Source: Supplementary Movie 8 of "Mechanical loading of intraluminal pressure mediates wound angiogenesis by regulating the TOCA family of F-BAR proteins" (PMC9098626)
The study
The authors cut blood vessels in living zebrafish, film their repair, and test how mechanical forces from blood flow act on endothelial cells. A cut vessel has an upstream stump, still connected to the side the heart pumps into, and a downstream stump.

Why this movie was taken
It is part of the description of blood movement in cut vessels. An arterial intersegmental vessel in an anaesthetised Tg(fli1a:Myr-EGFP) larva, about 3 days old, was cut by laser; tracers were then injected into the circulation. Green: endothelial cell membranes. Magenta: PEG-coated fluorescent microspheres, about 0.5 µm. Blue: quantum dots, about 10 nm, marking the lumen. Left panel: all three colours; right panel: microspheres and quantum dots only. Confocal imaging, about 75 frames per min; the printed clock (h:min:s.ms) runs from 0 to about 59 s. Lateral view, anterior left. The wide vessel at the bottom is probably the dorsal aorta, making the lower stump the upstream one; neither is labelled. Scale bar probably 10 µm.

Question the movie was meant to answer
Where are the two tracers in each stump, and how do the microspheres move over one minute?

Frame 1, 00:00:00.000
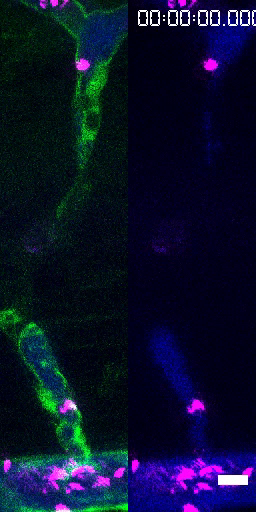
An intersegmental artery normally carries blood from the dorsal aorta up between the somites to the dorsal longitudinal vessel, through a tube of thin endothelial cells. The laser cut has turned this one into two blind stumps. The lower one, presumably upstream, should still feel aortic pressure but has no outlet; the upper one opens only into the dorsal vessel. The two tracers probe different kinds of transport: quantum dots of about 10 nm diffuse quickly and outline any connected lumen, whereas 0.5 µm microspheres diffuse slowly, so they travel far only if plasma carries them.

The lower stump already has a rounded, apparently closed endothelial tip, and quantum dots fill a broad lumen up to it, so the lumen communicates, or recently did, with the circulation. Microspheres are plentiful in the aorta, but the stump holds one conspicuous cluster partway along and none at the tip. In the upper stump, the lumen narrows from the dorsal vessel to a faint, thin thread of quantum dots, and one microsphere cluster sits at its mouth, suggesting a largely collapsed tube. Weak tracer-channel signal in the gap may be leaked tracer or debris. Both clusters are about 4 µm across, but isolated microspheres in the study's other recordings look just as large, so this is probably how a bright particle displays; "cluster" is only a label here, and each could be one particle. One frame cannot show whether they are moving or stuck.

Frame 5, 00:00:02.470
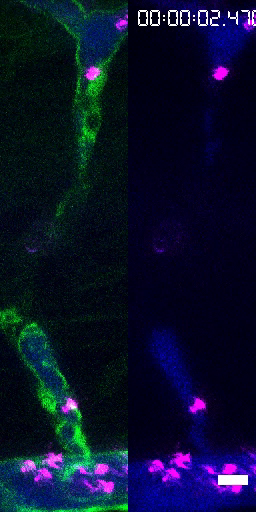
Blood keeps moving through both parent vessels, but neither stump shows through-flow. In the presumed aorta, the microspheres are replaced or rearranged at every sample, and those in the dorsal vessel come and go too, so plasma is carrying them past both openings. One group reaches the base of the lower stump but is gone from there by the next sample, without any visible advance up the tube.

The cluster inside the lower stump shifts about 2 µm toward the tip, then drifts back, ending almost where it began. It is therefore not rigidly fixed, but makes no net progress. Pressure pulses nudging plasma in a closed tube could do this, though at about three heartbeats per second at this age (PMC9251365) they are too fast to resolve here, and diffusion remains possible. The quantum-dot-filled tip still holds no microspheres.

In the upper stump, the cluster moves about 3 µm across the mouth and nearly 3 µm inward, so it is not fixed to the wall. Slow recirculation or diffusion could explain this; the thin lumen beyond stays free of microspheres.

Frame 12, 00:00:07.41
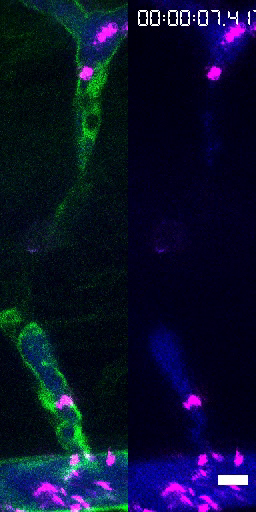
Both stumps remain stagnant side branches of vessels that carry flow. The presumed aorta holds a new set of microspheres at nearly every sample, crowded at about 5 s and with fewer than half as many a second later, and groups also sweep through the dorsal vessel. Microspheres repeatedly reach the base of the lower stump but none visibly advances up it, as expected if a tube without an outlet draws no sustained inflow.

The cluster inside that stump hardly moves at first, then ends about 2 µm nearer the tip, no more than its earlier back-and-forth. The upper cluster wanders about 2 µm toward the dorsal vessel, returns, then shifts sideways across the mouth without going deeper. Because neighbouring endothelial membranes hold still, these are movements within the lumen. Thermal diffusion of such particles could cover this distance in 5 s, so pressure pulses or recirculation are possible but not required. Quantum dots still fill the microsphere-free lower tip.

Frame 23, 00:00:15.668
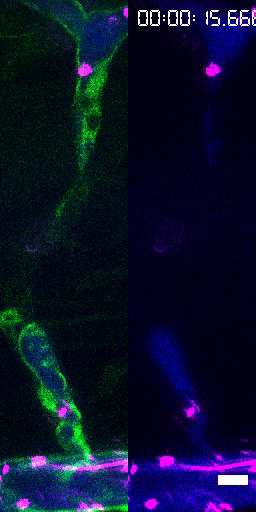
The lower stump still carries no detectable inflow: its microspheres slip back instead of being driven toward the tip. The cluster holds its place until about 11 s, then settles roughly 3 µm nearer the presumed aorta, more than undoing its earlier tipward shift. It also resolves into a compact body and a fainter oblique streak. These may be two particles, or one particle imaged at a different depth. The streak first runs beside the endothelial wall but then moves back with the body and lies clear of the wall, so it is not held there. A slow, reversible excursion of this size fits diffusion or slight sloshing in a closed tube. Quantum dots still fill the microsphere-free tip.

The aorta offers the contrast: new microspheres appear at each sample, and by 15.7 s one signal is drawn out for tens of micrometres along the dorsal wall, probably fast particles smeared during the scan. Dorsally, several groups occupy the funnel-shaped junction from 9 to 12 s and have cleared by 14 s, so exchange reaches the mouth of the upper stump. The deeper cluster there shifts only 1–2 µm, and none passes into the thin lumen.

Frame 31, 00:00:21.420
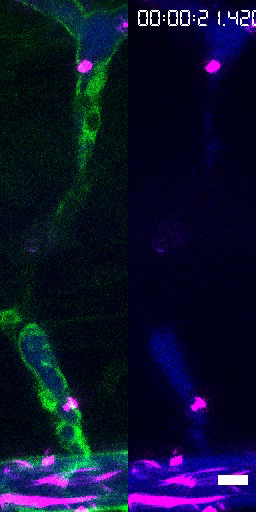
The lower stump still moves its microspheres without transporting them. Between about 16.5 and 18 s the whole cluster, compact body and fainter streak together, shifts roughly 3 µm, mostly across the lumen to the wall. Between 19 and 20.6 s it moves some 2–3 µm tipward, then stops in a lobed form overlapping the endothelial membrane signal. Pressure sloshing should push particles along the tube, so the sideways step fits diffusion better. The tipward gain only undoes the earlier retreat, and the quantum-dot-filled tip stays free of microspheres.

The presumed aorta keeps flowing, with new microspheres at each sample and signals drawn out for tens of micrometres by 20.6 s. Dorsally, two groups lie in the funnel-shaped junction at 20.6 s and are gone within a second, while the cluster at the stump mouth shifts only about 1 µm. Exchange therefore stops near that mouth. The cluster there takes smaller steps than earlier, so it may be slowed by a nearby endothelial wall.

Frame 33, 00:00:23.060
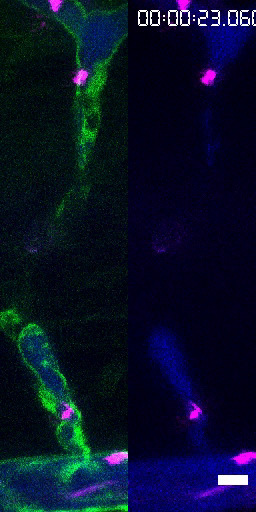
The upper stump takes its microsphere cluster deeper, although nothing shows sustained inflow. The cluster stays put until 22.2 s, then slides roughly 3–4 µm into the narrowing mouth within one sample, while the surrounding endothelial membranes hold still. It was therefore not stuck where it sat. Diffusion alone would rarely move even a single 0.5 µm particle this far in under a second, so a brief plasma displacement, or one particle replacing another, is plausible; another group had just appeared in the junction above and was gone from there by 23.1 s. The thin quantum-dot thread beyond remains free of microspheres.

In the lower stump, the cluster slips about 2–3 µm back toward the presumed aorta, again undoing its tipward gain. Its compact body and oblique streak become distinguishable again, with the same tilt as before. Microspheres in the aorta thin out sharply and change at each sample, yet none enters this stump, and its quantum-dot-filled tip still contains none.

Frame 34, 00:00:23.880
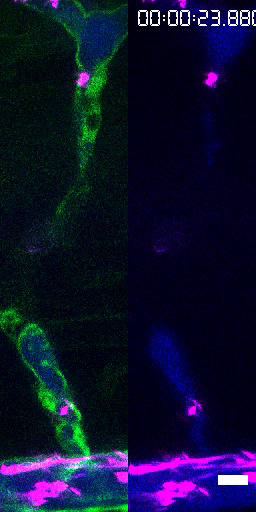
The aorta now delivers a dense burst of microspheres right past the lower stump's opening, yet the stump takes none up. Within one sample, the nearly empty aorta fills with a large mid-lumen group and with signals drawn out along its dorsal wall, across the stump's base. Particle supply at the mouth is therefore not what keeps the stump empty; without an outlet, the tube probably draws too little plasma to carry them in. The lumen at the base, about 5 µm wide as marked by quantum dots, should not bar 0.5 µm particles by size.

Inside the stump, the cluster's main body shifts only about 1 µm, while its fainter part lies as an arc along the endothelial wall. The passing burst does not drive it tipward, and the quantum-dot-filled tip stays free of microspheres.

The upper cluster edges about 1 µm further inward, keeping its recent gain without a second jump, so that slide was a brief displacement rather than the start of steady inflow.

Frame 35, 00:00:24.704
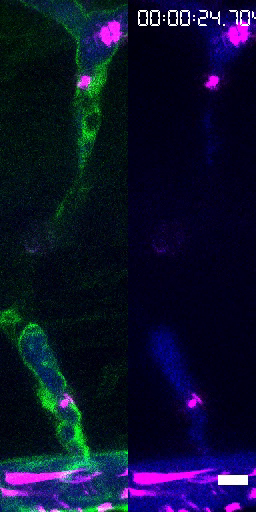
The dense burst passes the lower stump's opening without feeding it: microspheres vanish from the aorta's dorsal wall within one sample, and other drawn-out signals now lie deeper in the lumen. None has appeared between the stump's base and its resident cluster, so the aorta renews its particles in under a second while its blind branch keeps the same ones.

Inside the stump, the cluster's compact body and fainter part move together about 2 µm tipward, while the endothelial membranes stay in place. The fainter part is therefore not anchored to the wall. The step remains within the cluster's earlier back-and-forth, so slight sloshing or diffusion is enough to explain it, and the quantum-dot-filled tip still holds no microspheres.

Dorsally, a large lobed group arrives in the junction, while the cluster at the upper stump's mouth edges another 1 µm or so inward. With repeated small inward steps, a slow inward creep is now harder to dismiss than I suggested, but no microsphere has reached the thin quantum-dot thread.

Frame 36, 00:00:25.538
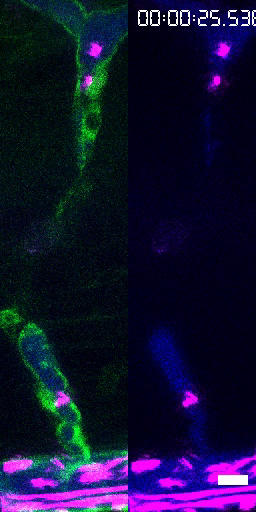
The presumed aorta is now loaded with microspheres across its visible depth, including beside the lower stump's opening, yet the blind tube still takes up none. Short, thick signals lie along the dorsal side and long streaks run deeper, fitting faster plasma away from the wall, although a change in heartbeat phase during the scan could also produce this.

Inside the stump, the resident cluster becomes one compact triangle and moves obliquely, about 1 µm tipward and 1 µm across the lumen. A step this small has no clear preferred direction, so it fits diffusion and gives no evidence of pressure-driven inflow despite the heavy load outside.

Dorsally, a microsphere group, probably part of the previous one, now lies some 7 µm closer to the upper stump's mouth. The cluster there moves only about 1 µm sideways, so the inward creep pauses, and the thin quantum-dot thread remains free of microspheres.

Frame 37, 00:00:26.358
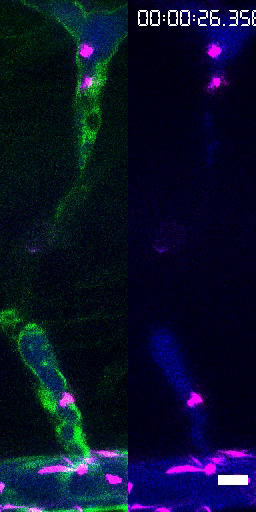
The lower stump remains isolated from convective delivery even with microspheres directly at its opening. The presumed aorta loses most of its dense load within one sample, its long deep streaks giving way to scattered short signals, so particles arrive in bouts. Several of those remaining lie at the stump's base, but none appears in the quantum-dot-filled lumen between there and the resident cluster.

That cluster moves nearly 2 µm, mostly across the lumen toward the opposite wall, and keeps its compact, lobed shape. The sideways step again favours diffusion over inflow. The tip still contains no microspheres.

Dorsally, the group in the junction, probably the same one, shifts about 3 µm sideways to the endothelial wall without descending. Earlier groups left within a second, so this one probably sits in slower plasma near the upper stump. The cluster at the mouth barely moves, and the thin quantum-dot thread remains free of microspheres.

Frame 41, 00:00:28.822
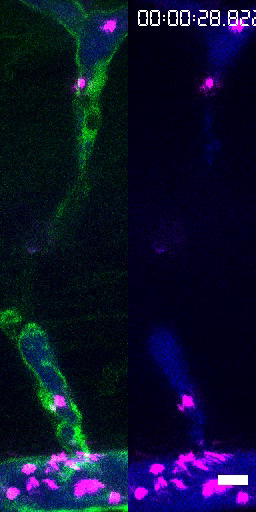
The aorta's flow appears pulsatile, while the lower stump stays nearly stagnant beside it. The aorta is almost empty of microspheres at 27.2 s and holds long streaks from dorsal wall to deep lumen at 28.0 s. By 28.8 s it is full of mostly compact, rounded groups, so these moved little while being scanned. Streaking that changes across the whole depth fits scans catching different heartbeat phases, weakening my earlier reading of faster plasma away from the wall.

With aortic particles crowding the stump's opening, a faint microsphere signal appears just inside its base. A similar faint signal lies just outside the stump's wall at the same level, where no lumen exists, so out-of-focus aortic particles are the likelier source than a first entry. The resident cluster drifts about 2–3 µm, mostly across the lumen, and regains a short tail near the wall. The tip stays microsphere-free.

Dorsally, the lingering group moves about 3 µm away from the upper stump, then is gone by 28.0 s, confirming exchange at the junction. The mouth cluster shifts about 3 µm sideways and dips about 1.5 µm deeper at 27.2 s, but keeps little of that depth.

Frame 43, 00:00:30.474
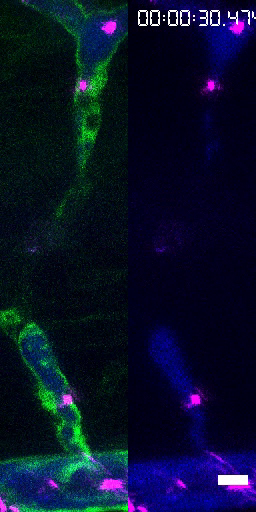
The lower stump still admits no lasting particles, even when the aorta brings them to its base. A bright microsphere group sits at the opening at 29.6 s, but by 30.5 s only a thin oblique streak joins the base to the aortic lumen, and the tube just inside is empty. The faint signal at the base has gone, as expected of out-of-focus aortic signal. The streak may be a particle crossing the opening during the scan; its direction cannot be read.

The resident cluster moves about 2 µm across the lumen by 29.6 s, then another 1–1.5 µm across and slightly tipward, while its tail fades and it becomes more compact. Such mainly sideways steps again fit diffusion. The quantum-dot-filled tip remains microsphere-free.

The aorta goes from crowded to streaked to sparse. Dorsally, one group appears and clears within a sample while another is still present in the junction; the mouth cluster shifts about 1 µm, barely inward, without entering the thin thread.

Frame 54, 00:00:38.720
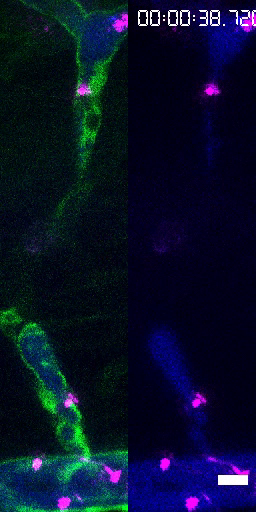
Both stumps still jostle their resident microspheres without drawing in new ones. The lower cluster edges about 1 µm tipward by 32–34 s, slips nearly 3 µm back by 35.4 s, regains about 2 µm within a sample, then loses about 1 µm of that. Its compact body opens into lobes, with the oblique streak at its usual tilt; steps in both directions fit diffusion or slight sloshing. The quantum-dot-filled tip stays microsphere-free, although the aorta delivers two further dense bouts past the opening, near 33 and 37 s.

A thin oblique streak at the stump's base recurs with nearly the same place and tilt as at 30.5 s, and again no particle lies in the tube just inside. This weakens my idea of a particle crossing the opening and favours aortic particles passing it during the scan.

The upper cluster first backs about 1 µm toward the dorsal vessel, then moves some 3 µm inward after 35.4 s. Its creep is therefore reversible rather than steady inflow, despite a small net gain. Groups in the junction clear and are replaced above it, while the thin quantum-dot thread beyond stays empty of microspheres.

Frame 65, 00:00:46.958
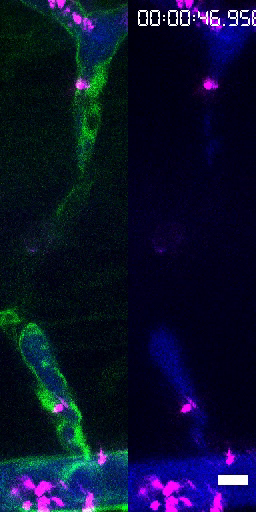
Neither stump develops net transport: the upper cluster's inward creep now reverses, and the lower cluster mainly crosses its own tube. In the upper stump, the cluster holds its place and then edges 1.5–2 µm inward, reaching its deepest point so far at about 43 s, some 10 µm deeper than at the start. There the quantum-dot lumen tapers until it is barely visible, above the separate thin thread. It then backs roughly 3–4 µm toward the dorsal vessel by 47.0 s, erasing much of the recent gain. Steady inflow is therefore unlikely, and reversible plasma displacement or diffusion fits better.

In the lower stump, the cluster drifts about 3 µm across the lumen by 45.3 s, returns slightly, then steps some 2 µm across and 1 µm toward the aorta in the last sample. It ends as a compact body with a fainter part behind. Lateral wandering again favours diffusion over pressure-driven flow.

Microspheres sit at the stump's opening at 40.4 and 41.2 s, then are gone by 42.0 s, and others appear there at 45.3 s. A very faint signal just inside the base at 47.0 s could be a lone particle, out-of-focus aortic signal or noise. The quantum-dot-filled tip still contains no microspheres.

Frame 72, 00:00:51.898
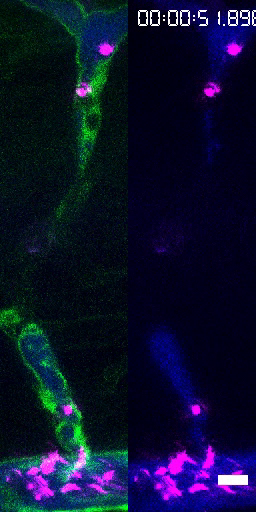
Both stumps again move their resident microspheres back and forth without gaining flow. In the lower one, the cluster jumps about 2 µm tipward by 47.8 s and is back within the next sample, so it was briefly displaced, perhaps by a small plasma slosh or by diffusion alone. It then drifts some 1–2 µm obliquely, across the lumen and toward the presumed aorta, becoming more compact, as diffusion would allow. The faint signal just inside the base at 47.0 s does not persist, and the quantum-dot-filled tip stays microsphere-free.

Aortic microspheres reach the opening at 50.3 and 51.1 s. By 51.9 s, during a dense bout, an elongated signal overlaps the endothelial membrane at the stump's base, the closest approach to entry so far; it may only be passing, and the tube above it remains empty.

In the dorsal junction, several groups give way to one that lingers from 50.3 s, barely descending, as expected in slow plasma. The upper cluster edges about 2 µm inward, recovering part of its retreat, while the thin thread beyond stays microsphere-free.

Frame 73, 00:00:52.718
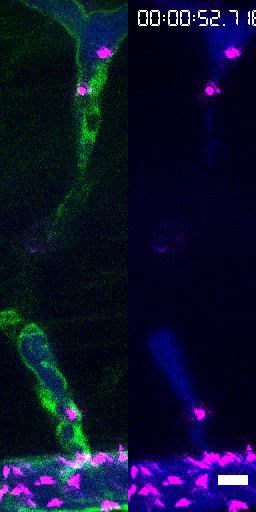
The lower stump fails to keep the particle that came closest to entering it. The elongated signal overlapping the endothelial membrane at its base is gone within one sample, and aortic microspheres now lie in a row along the dorsal wall, straight across the opening. That signal was therefore probably passing, or dipped in briefly and was swept out, since the tube between the base and the resident cluster remains empty. Quantum-dot signal continues through this short stretch, about 5 µm wide, so small tracer still has a path and 0.5 µm microspheres should fit through it; the missing ingredient is probably inflow to carry them.

The resident cluster slips about 2 µm, mainly back toward the presumed aorta and slightly toward the wall, against the direction inflow would push it. This stays within its earlier wandering, and the quantum-dot-filled tip is still microsphere-free.

Dorsally, the lingering group descends only about 1 µm, and the upper stump's cluster barely shifts, so plasma near that mouth is almost still.

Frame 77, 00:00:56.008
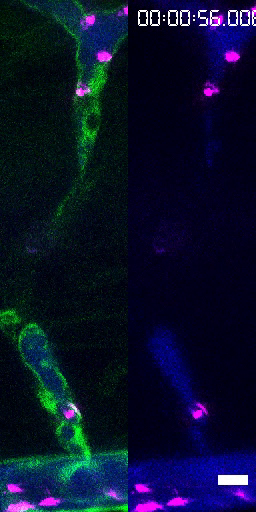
The lower stump again takes up no microspheres, even at peak supply. Aortic particles gather directly at its opening by 54.4 s and become a dense, streaked bout at 55.2 s. By 56.0 s the flow has swept the dorsal side of the aorta clear, and the short quantum-dot-marked stretch inside the stump's base remains empty of particles.

The resident cluster's main body shifts about 1 µm or less, while its faint fringe sharpens into an arc along the endothelial wall. The arc has the tilt and position relative to the body that the streak had before, so it has probably come back into focus rather than rotated or arrived; no newcomer was seen in the tube below. The tip stays microsphere-free.

In the upper stump, the lingering junction group descends about 3 µm by 55.2 s, then backs by half, while the mouth cluster edges about 1 µm inward, retreats about 2 µm and regains half. Over the last two samples they move oppositely, which fits independent diffusion or local recirculation better than one shared plasma slosh. The thin thread remains particle-free.

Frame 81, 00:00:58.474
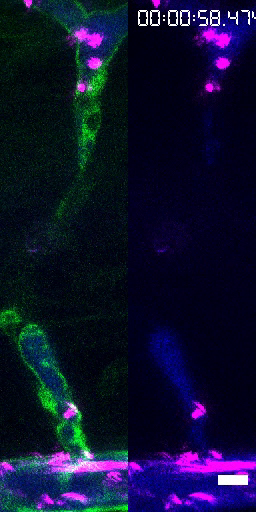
The cut artery ends the minute as it began, with two blind branches that exchange particles only near their openings. The presumed aorta brings microspheres to the lower stump's mouth at 56.8 s, clears them from there by 57.7 s, then sends a dense, streaked bout along its dorsal wall. One signal again overlaps the endothelial membrane at the stump's base, but the similar one at 51.9 s was gone within a sample, so entry is unproven. The resident cluster moves about 1 µm tipward at most, its body closing on the wall-side arc, and the quantum-dot-filled tip still holds no microspheres.

Dorsally, the lingering group drifts about 4 µm toward the upper stump's mouth as others gather above it, fitting slow plasma in the junction. The mouth cluster instead backs about 1 µm, so nothing is drawn into the thin lumen.

Small tracer thus reaches where microspheres do not. The broad lower and thin upper lumens fit aortic pressure distending only the upstream stump, though pressure was not measured here.

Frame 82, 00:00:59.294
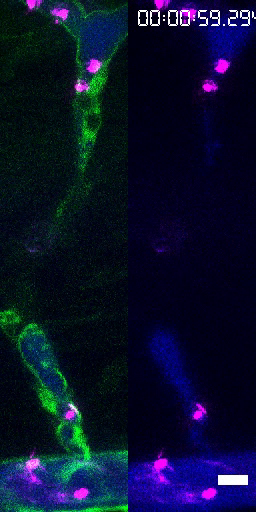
The lower stump ends the minute without keeping a newcomer: the signal overlapping the endothelial membrane at its base is gone within one sample, as at 51.9 s, and no particle has appeared between there and the resident cluster. It was therefore probably passing in the presumed aorta, whose dense, streaked bout has given way to two compact groups and some faint signal.

Inside the stump, the microspheres shift less than 1 µm. Their main body becomes rounder and separates from the arc along the endothelial wall. The arc overlaps the wall now, but the same feature earlier lay clear of it and followed the body across the lumen, so it is probably a second part or a depth-dependent image of the same particle rather than something adhering. Faint quantum-dot signal still runs below them, and the filled tip remains microsphere-free.

Dorsally, the groups high in the junction have cleared, while the lingering group descends only about 1 µm and the mouth cluster stays put. Fast exchange thus ends within the junction, leaving nearly still plasma at the upper stump's mouth.

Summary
An intersegmental artery carries blood only while it has both an inlet and an outlet; cutting it left two blind stumps on vessels that still flow. Throughout 0–59 s, the presumed aorta replaced its microspheres within about a second, in bouts (densest near 25.5, 33 and 37 s), yet none visibly advanced into the lower stump. Its resident cluster wandered over about 6 µm, often across the lumen, and ended about 2 µm nearer the aorta. Quantum dots filled the broad, microsphere-free tip.

In the upper stump, groups exchanged within the junction. The mouth cluster moved reversibly: 3–4 µm inward at 22–23 s, to some 10 µm deep by 43 s, back by 47 s, inward again by 51.9 s. If it is the same cluster throughout, it ended about 7 µm deeper. It stopped where the quantum-dot lumen tapers away and never entered the thin thread. A broad upstream and thin downstream lumen fit aortic pressure distending only the upstream stump, but pressure was not measured.

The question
Quantum dots mark the lower stump up to its tip, about 9 µm wide there and 5–6 µm nearer the aorta. They mark the upper stump as a tapering funnel, then a thread about 2.5 µm wide. Microspheres lie a third to two-fifths of the way up the lower stump and in the mouth of the upper one, never at either end. Particles overlapping the lower base at 51.9 and 58.5 s did not stay.

Step-to-step motion gives an apparent diffusion coefficient of about 0.25–0.45 µm²/s in both stumps. That fits one or a few 0.5 µm spheres undergoing Brownian motion in nearly still plasma (about 0.4–0.6 expected at 1.5–2 mPa·s, an assumed viscosity), not a solid 4 µm aggregate (below 0.1). In a companion recording of what appears to be the same cut vessel, the aorta carried microspheres throughout another minute and none moved up the stump; in an intact intersegmental artery they appeared in 39 of 84 samples. The movie therefore answers clearly for location and absence of sustained flow. Small pressure sloshing cannot be excluded: 0.8 s sampling misses heartbeats of about three per second (PMC9251365), and one plane misses particles above or below. Stump identity is inferred from anatomy.

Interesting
1. The lower cluster needs no adhesion or constriction to stay: its 2 µm net shift is ordinary for free diffusion. Its 6 µm range is on the low side (roughly 1 in 6 to 1 in 15 simulated free particles), so mild confinement remains possible. Its body and oblique streak keep one tilt all minute, unlike a tumbling aggregate. Confidence: moderate, from one trajectory. Test: fast volumetric tracking of sparse, single microspheres.

2. The upper cluster's 7 µm net inward shift is close to what diffusion gives in a minute, but the single jump at 22–23 s is too large for typical diffusion. A brief plasma displacement or one particle replacing another could explain it. Confidence: low to moderate. Test: faster tracking with the heart briefly stopped, and quantum-dot photobleaching recovery in the thread.

3. A weak, curved signal persists in the gap in both tracer channels. In another cut vessel of this study, a similar curved signal was present in the quantum-dot channel before quantum dots reached the aorta, and did not brighten afterwards. Laser-made autofluorescent debris is therefore likelier than leaked tracer. Confidence: moderate, because the larva differs. Test: image this wound before tracer injection, then use a macrophage reporter.

